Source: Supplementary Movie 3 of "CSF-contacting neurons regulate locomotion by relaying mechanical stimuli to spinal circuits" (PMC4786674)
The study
The authors ask what cerebrospinal fluid-contacting neurons (CSF-cNs), ciliated cells around the central canal of the spinal cord, sense and whether this matters for locomotion, using calcium imaging and behaviour in zebrafish larvae.

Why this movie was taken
It combines two-photon calcium imaging with high-speed video (675 Hz) of a 5–6 dpf Tg(pkd2l1:GCaMP5, pkd2l1:tagRFP) larva, not paralysed, held in agar with its tail free. A brief water jet to the otic vesicle is the stimulus. CSF-cNs express GCaMP5G (brighter when calcium rises) and tagRFP (calcium-independent, used to track cells and correct motion artefacts). Top left: infrared view of the larva, cyan dots along the tail; top right: tail angle. Below left, matched to the plots beside them: GCaMP5G (upper) and tagRFP (lower) images, in grey. Right: ΔF/F of GCaMP5G (green) and tagRFP (magenta), and their ratio ΔR/R (blue). Frames with failed cell tracking are omitted from traces. Time axes run 0–5 s; no scale bar. Which cell is plotted is not stated.

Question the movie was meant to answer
Does calcium in CSF-cNs change when the tail moves actively, or does it stay the same?

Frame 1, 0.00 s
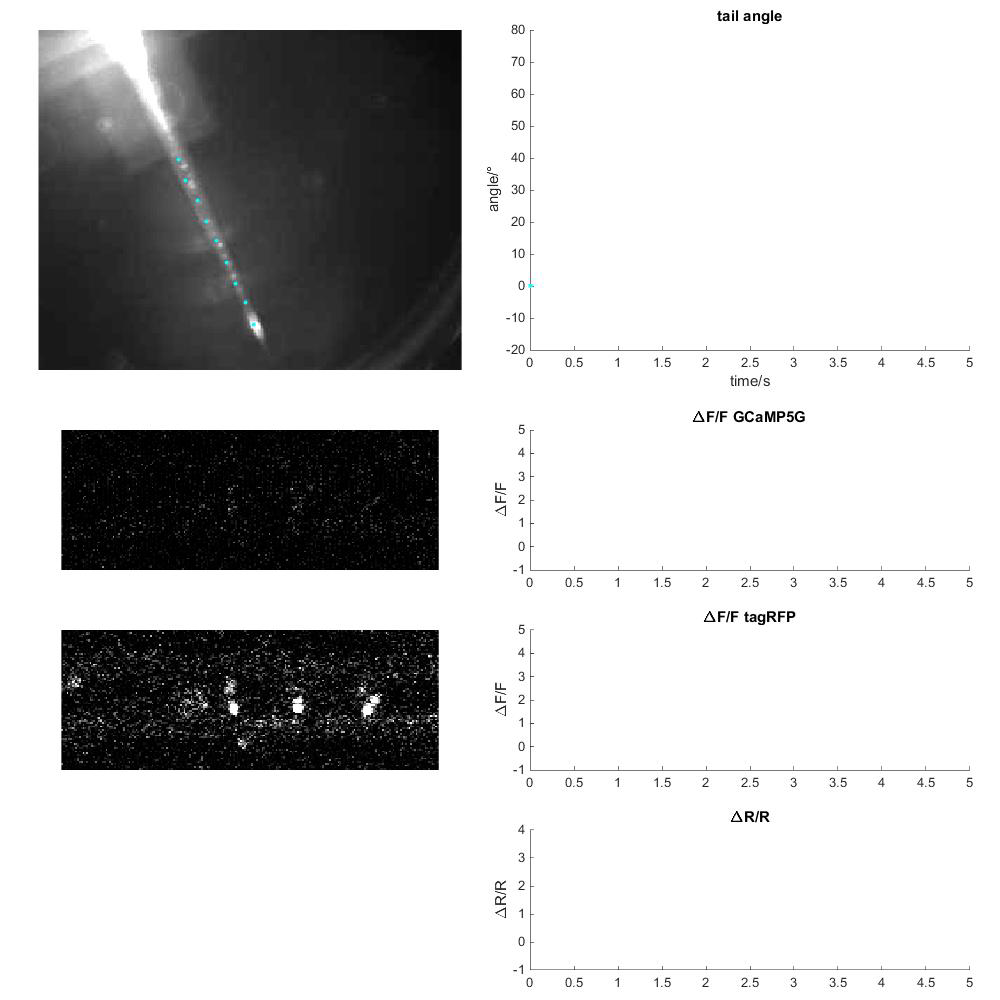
CSF-contacting neurons sit around the central canal of the spinal cord, each extending a short apical process with a cilium and microvilli into the cerebrospinal fluid. Other work shows that they are mostly GABAergic, carry the cation channel Pkd2l1 and send ascending axons onto spinal interneurons and motor neurons, so they could feed information from the canal back into the locomotor circuit. Here the water jet to the otic vesicle should excite sensory hair cells and, through hindbrain neurons descending to the cord, make the axial muscles bend the tail. Because the larva is not paralysed, contraction can physically deform the cord and canal, so the experiment can ask whether calcium in these cells changes with active movement. A rise alone would not separate mechanical activation from synaptic drive by the motor circuit.

At this moment the motor system is quiet: the tail lies straight and its angle is 0°. The CSF-cNs are present and in focus, since tagRFP marks three bright cells or small clusters and a few fainter ones in a row along the cord. GCaMP5G at the same positions barely rises above noise, which suggests low resting calcium, though GCaMP5G is dim at rest and cannot exclude sparse spiking. No trace has accumulated yet, so this is the starting point for comparison.

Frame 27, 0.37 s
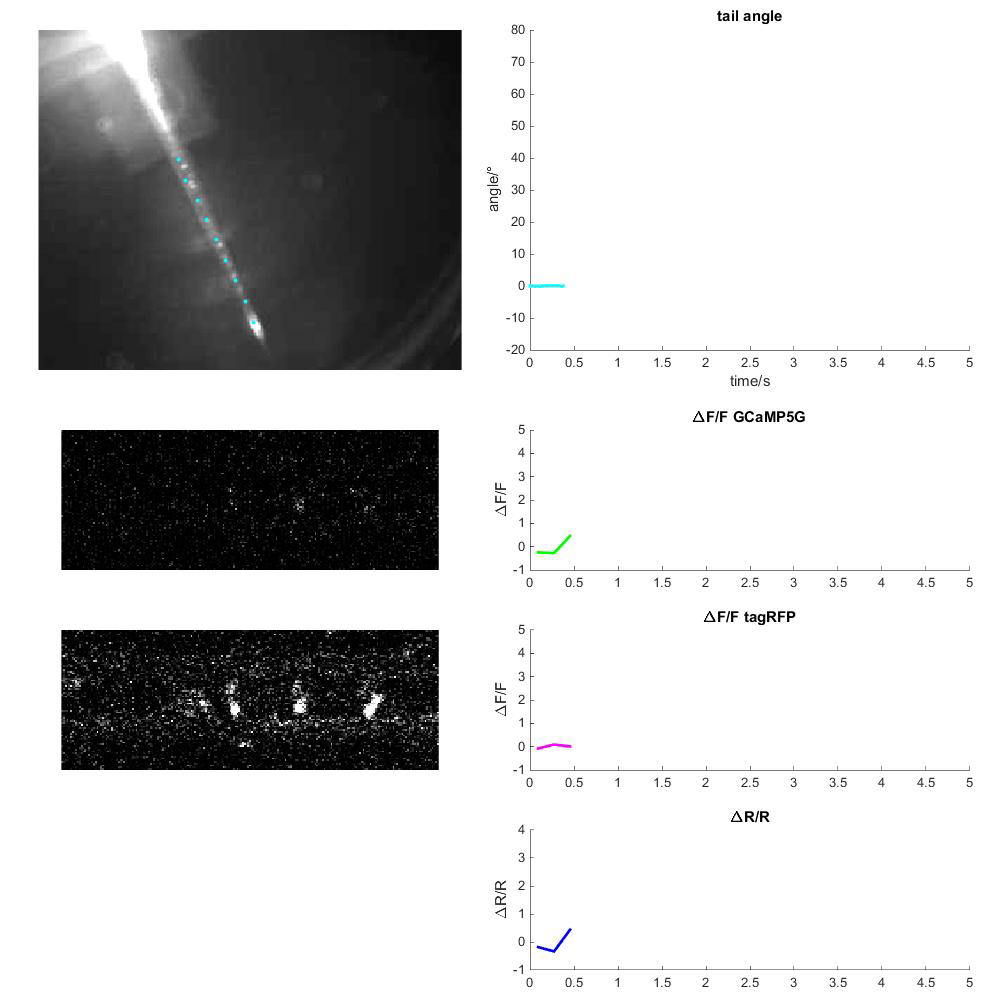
The motor system is still at rest: the tail stays straight and its angle holds at 0°, so either the jet has not yet arrived or it has not yet recruited the swimming circuit. This stretch gives the CSF-cNs' baseline without muscle contraction. Their tagRFP signal stays near zero change and the cells keep their places along the cord, so the tissue is not visibly being displaced.

GCaMP5G in the plotted cell sits slightly below zero for two samples, then reaches about 0.5, and the ratio follows. A few more photons appear over the middle cell. I would not call this activation yet: it is one sample from a very dim indicator, where photon noise alone could give such a step. A small spontaneous calcium event, which CSF-cNs are known to produce, is also possible. That sample is plotted near 0.46 s, slightly ahead of the tail trace, so its timing relative to any movement is still open.

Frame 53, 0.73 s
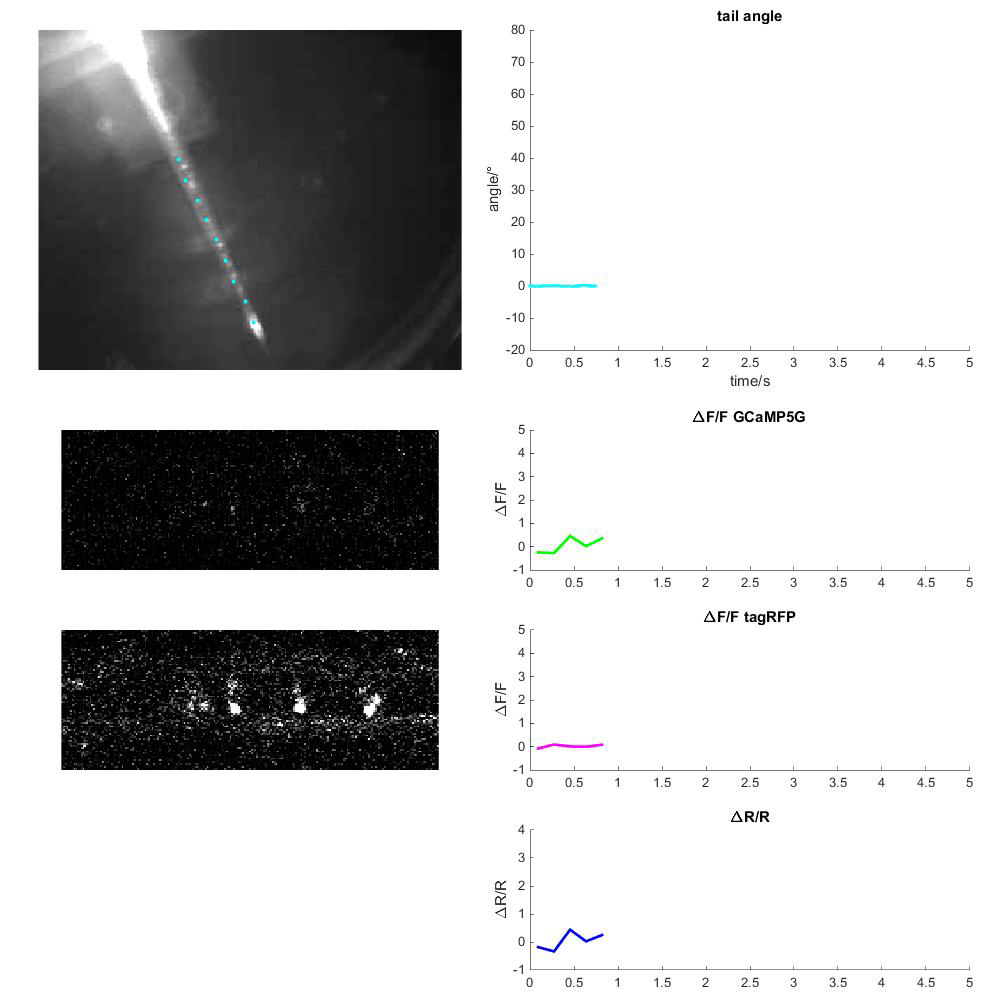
The plotted CSF-cN is still at baseline and the motor circuit is still silent: the tail stays straight, with its angle at 0°, so nothing is yet bending the cord or canal.

The cell's GCaMP5G signal falls from about 0.5 back to near zero in one sample, then returns to about 0.4, and the ratio follows while tagRFP stays flat. This weakens the idea of a spontaneous calcium event at 0.46 s. GCaMP5G usually takes several hundred milliseconds to decay, so a single transient should not vanish almost completely within about 0.18 s; photon noise is the likelier cause, although small, brief calcium fluctuations cannot be excluded. No CSF-cN brightens persistently in the GCaMP5G image.

These swings therefore set the cell's resting scatter, roughly −0.3 to 0.5, which a movement-related response would have to exceed clearly or outlast.

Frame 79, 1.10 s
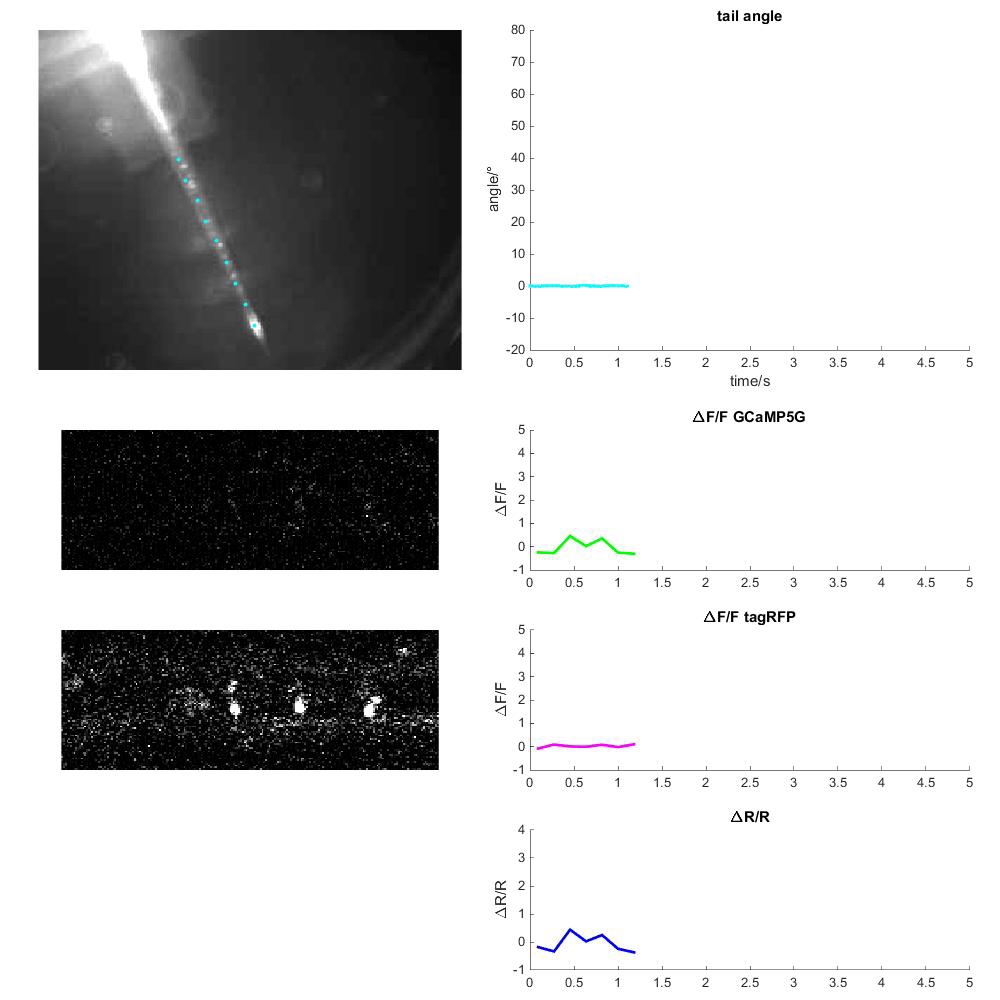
The system is still at rest. The tail stays straight at 0°, so no contraction is loading the canal, and the plotted CSF-cN ends the interval with GCaMP5G back at about −0.25 to −0.3, where it began. Calcium is therefore not building up ahead of movement.

The tagRFP signal stays within about 0.1 of zero and the cells hold their places, so neither loss of focus nor displacement of the cord explains the fall. The values below zero need not mean inhibition or calcium extrusion, because ΔF/F is measured against a chosen baseline and resting GCaMP5G yields very few photons. The three higher samples between two low pairs leave room for a weak spontaneous fluctuation, but the dip to near zero between them still favours noise. No CSF-cN brightens clearly in the GCaMP5G image. About 1.1 s of rest now gives a usable reference for any response to active bending.

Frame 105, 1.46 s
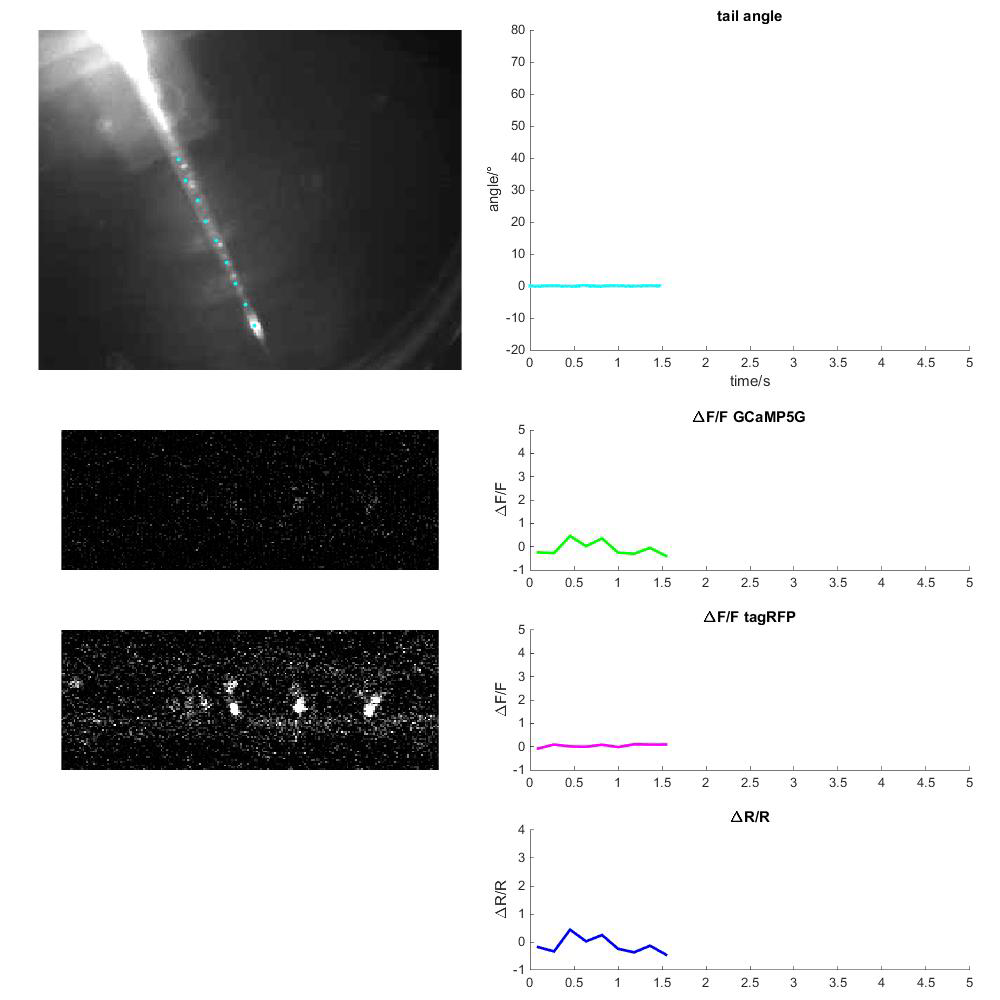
The spinal motor circuit is still silent and the plotted CSF-cN shows no activation: the tail stays straight at 0°, while GCaMP5G goes to just below zero and then to about −0.4, its lowest value so far. The ratio follows, to roughly −0.45, while tagRFP holds near 0.1 and the bright cells keep their places, so neither movement nor focal drift accounts for the dip.

The resting scatter I gave earlier therefore widens slightly, to about −0.4 to 0.5. The last four samples all lie at or below zero, which could mean that the higher values between 0.46 and 0.82 s included a little spontaneous calcium activity that has since subsided, but with so few photons this remains a guess. The faint GCaMP5G speckle over the middle and neighbouring cells is no brighter than before. Any mechanical or synaptic drive linked to active bending has yet to be tested.

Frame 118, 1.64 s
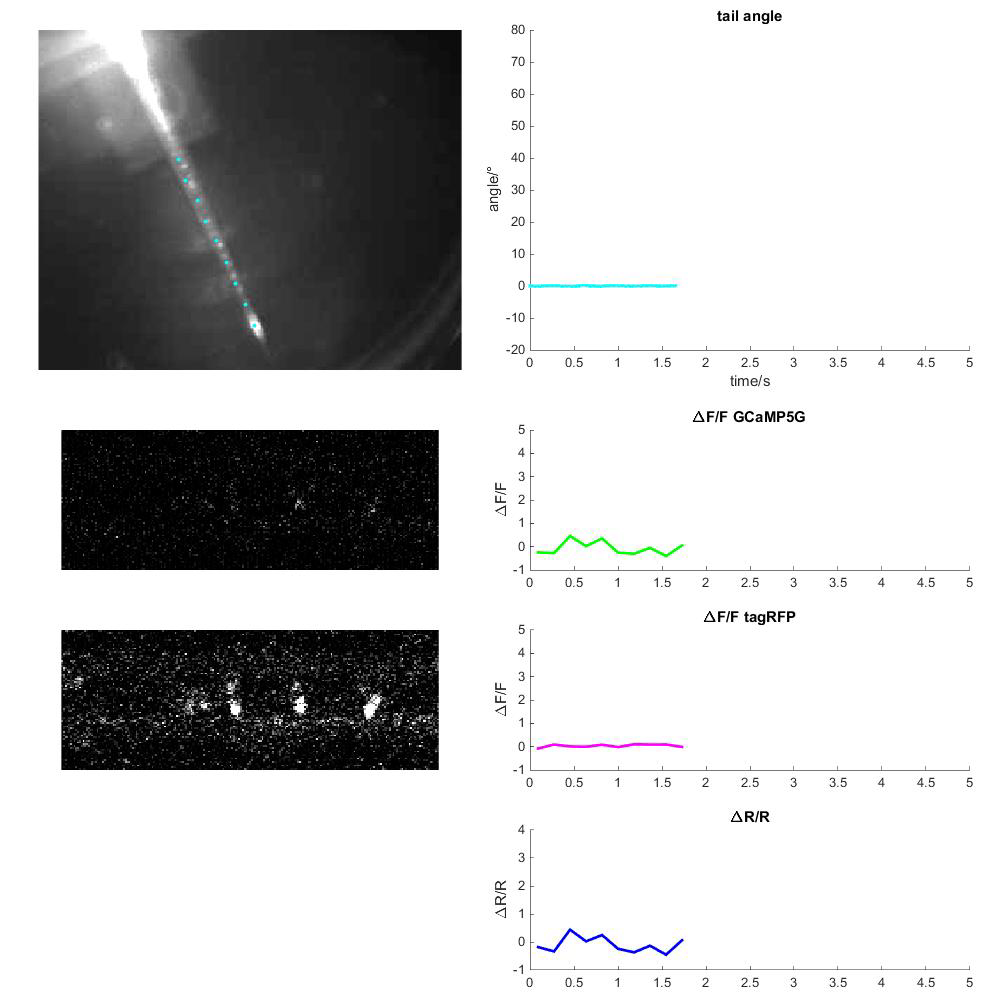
The system is still at rest. The tail stays straight at 0°, so no muscle contraction is yet bending the cord, and the plotted CSF-cN remains within its resting range. Its one new GCaMP5G sample rises from about −0.4 to 0.1, and the ratio follows, while tagRFP settles near zero and the cells keep their places.

This rebound suggests that the previous low point was photon noise rather than a lasting fall in calcium. It also weakens my guess that a little spontaneous activity had subsided. GCaMP5G looks slightly more concentrated over the middle cell, but only by a few pixels in a single scan, and it is not known whether that is the plotted cell. Nothing here indicates activation ahead of movement, so the comparison with active bending still rests on a flat, noisy baseline.

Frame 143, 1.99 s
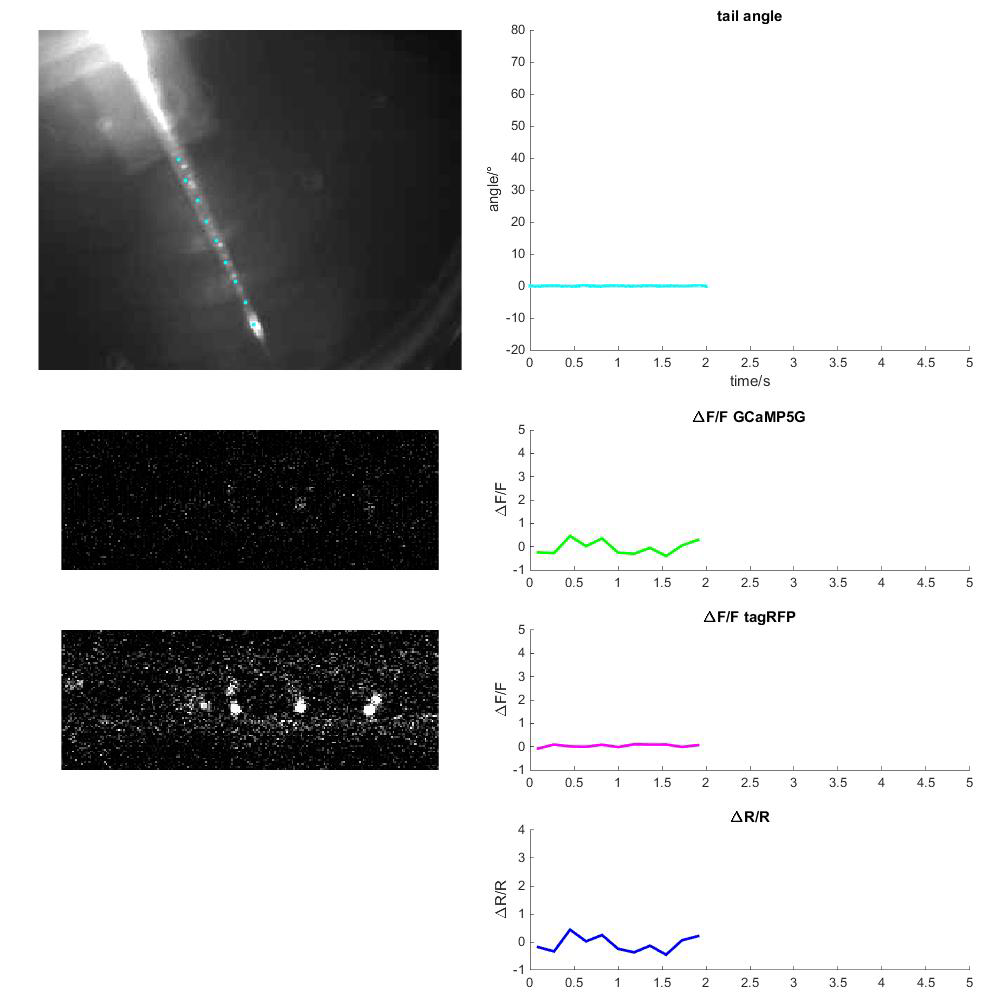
The plotted CSF-cN stays within its resting range and the swimming circuit remains silent, with the tail straight at 0° through 2 s. The one new GCaMP5G sample continues the rebound, from about 0.1 to 0.3, and the ratio reaches about 0.2, while tagRFP stays near 0.1 and the cells keep their places.

Two successive rises could be the start of a small spontaneous calcium event, but the level is still below the 0.5 reached earlier at rest, and the faint GCaMP5G speckle over the middle cell is no clearer than before. Noise remains the simpler reading. With no bend in the tail, there is no sign of muscle contraction that could load the canal, so this drift cannot be a response to active movement. If the tail moves soon, a step of this size should not be counted as part of the response.

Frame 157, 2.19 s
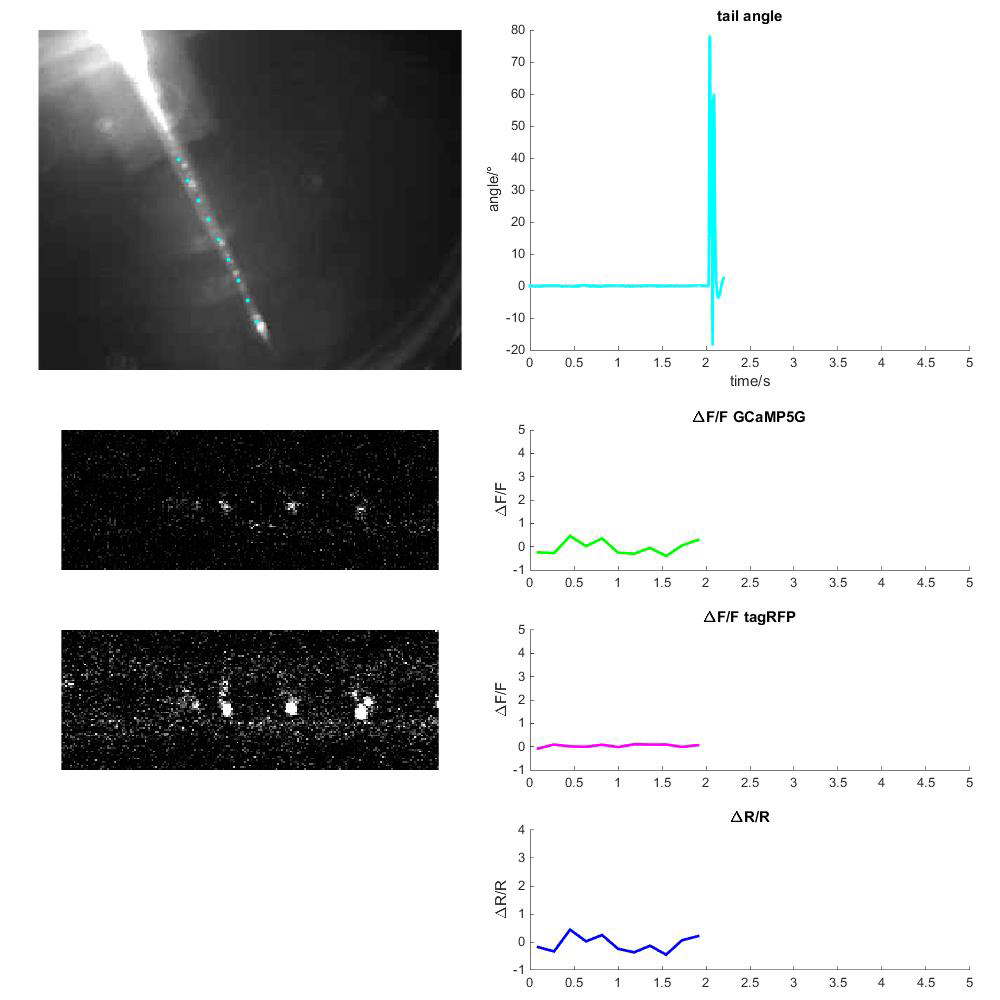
The larva makes a brief, vigorous escape-like movement, and several CSF-cNs have higher GCaMP5G signal straight after it. The tail angle leaves 0° just after 2.02 s, reaches about 78°, crosses to −18°, swings back to 60° on the first side and settles within a few degrees of zero by about 2.15 s. Such a fast, lopsided start suggests that the jet recruited hindbrain escape neurons, probably including the Mauthner cell, which drive motor neurons on one side.

During the bends the tagRFP cells break up and fade, and no sample is plotted, so calcium at that moment is unknown. Once the tail straightens, GCaMP5G marks the three main tagRFP positions more clearly than at rest, which suggests that calcium rose in several cells together. GCaMP5G's slow decay would let this outlast a bout of about 0.1 s. However, the cells sit slightly displaced along the cord and tagRFP also looks somewhat brighter, so a focus change could contribute; the ratio has not yet been updated. Canal compression and synaptic drive both remain possible causes.

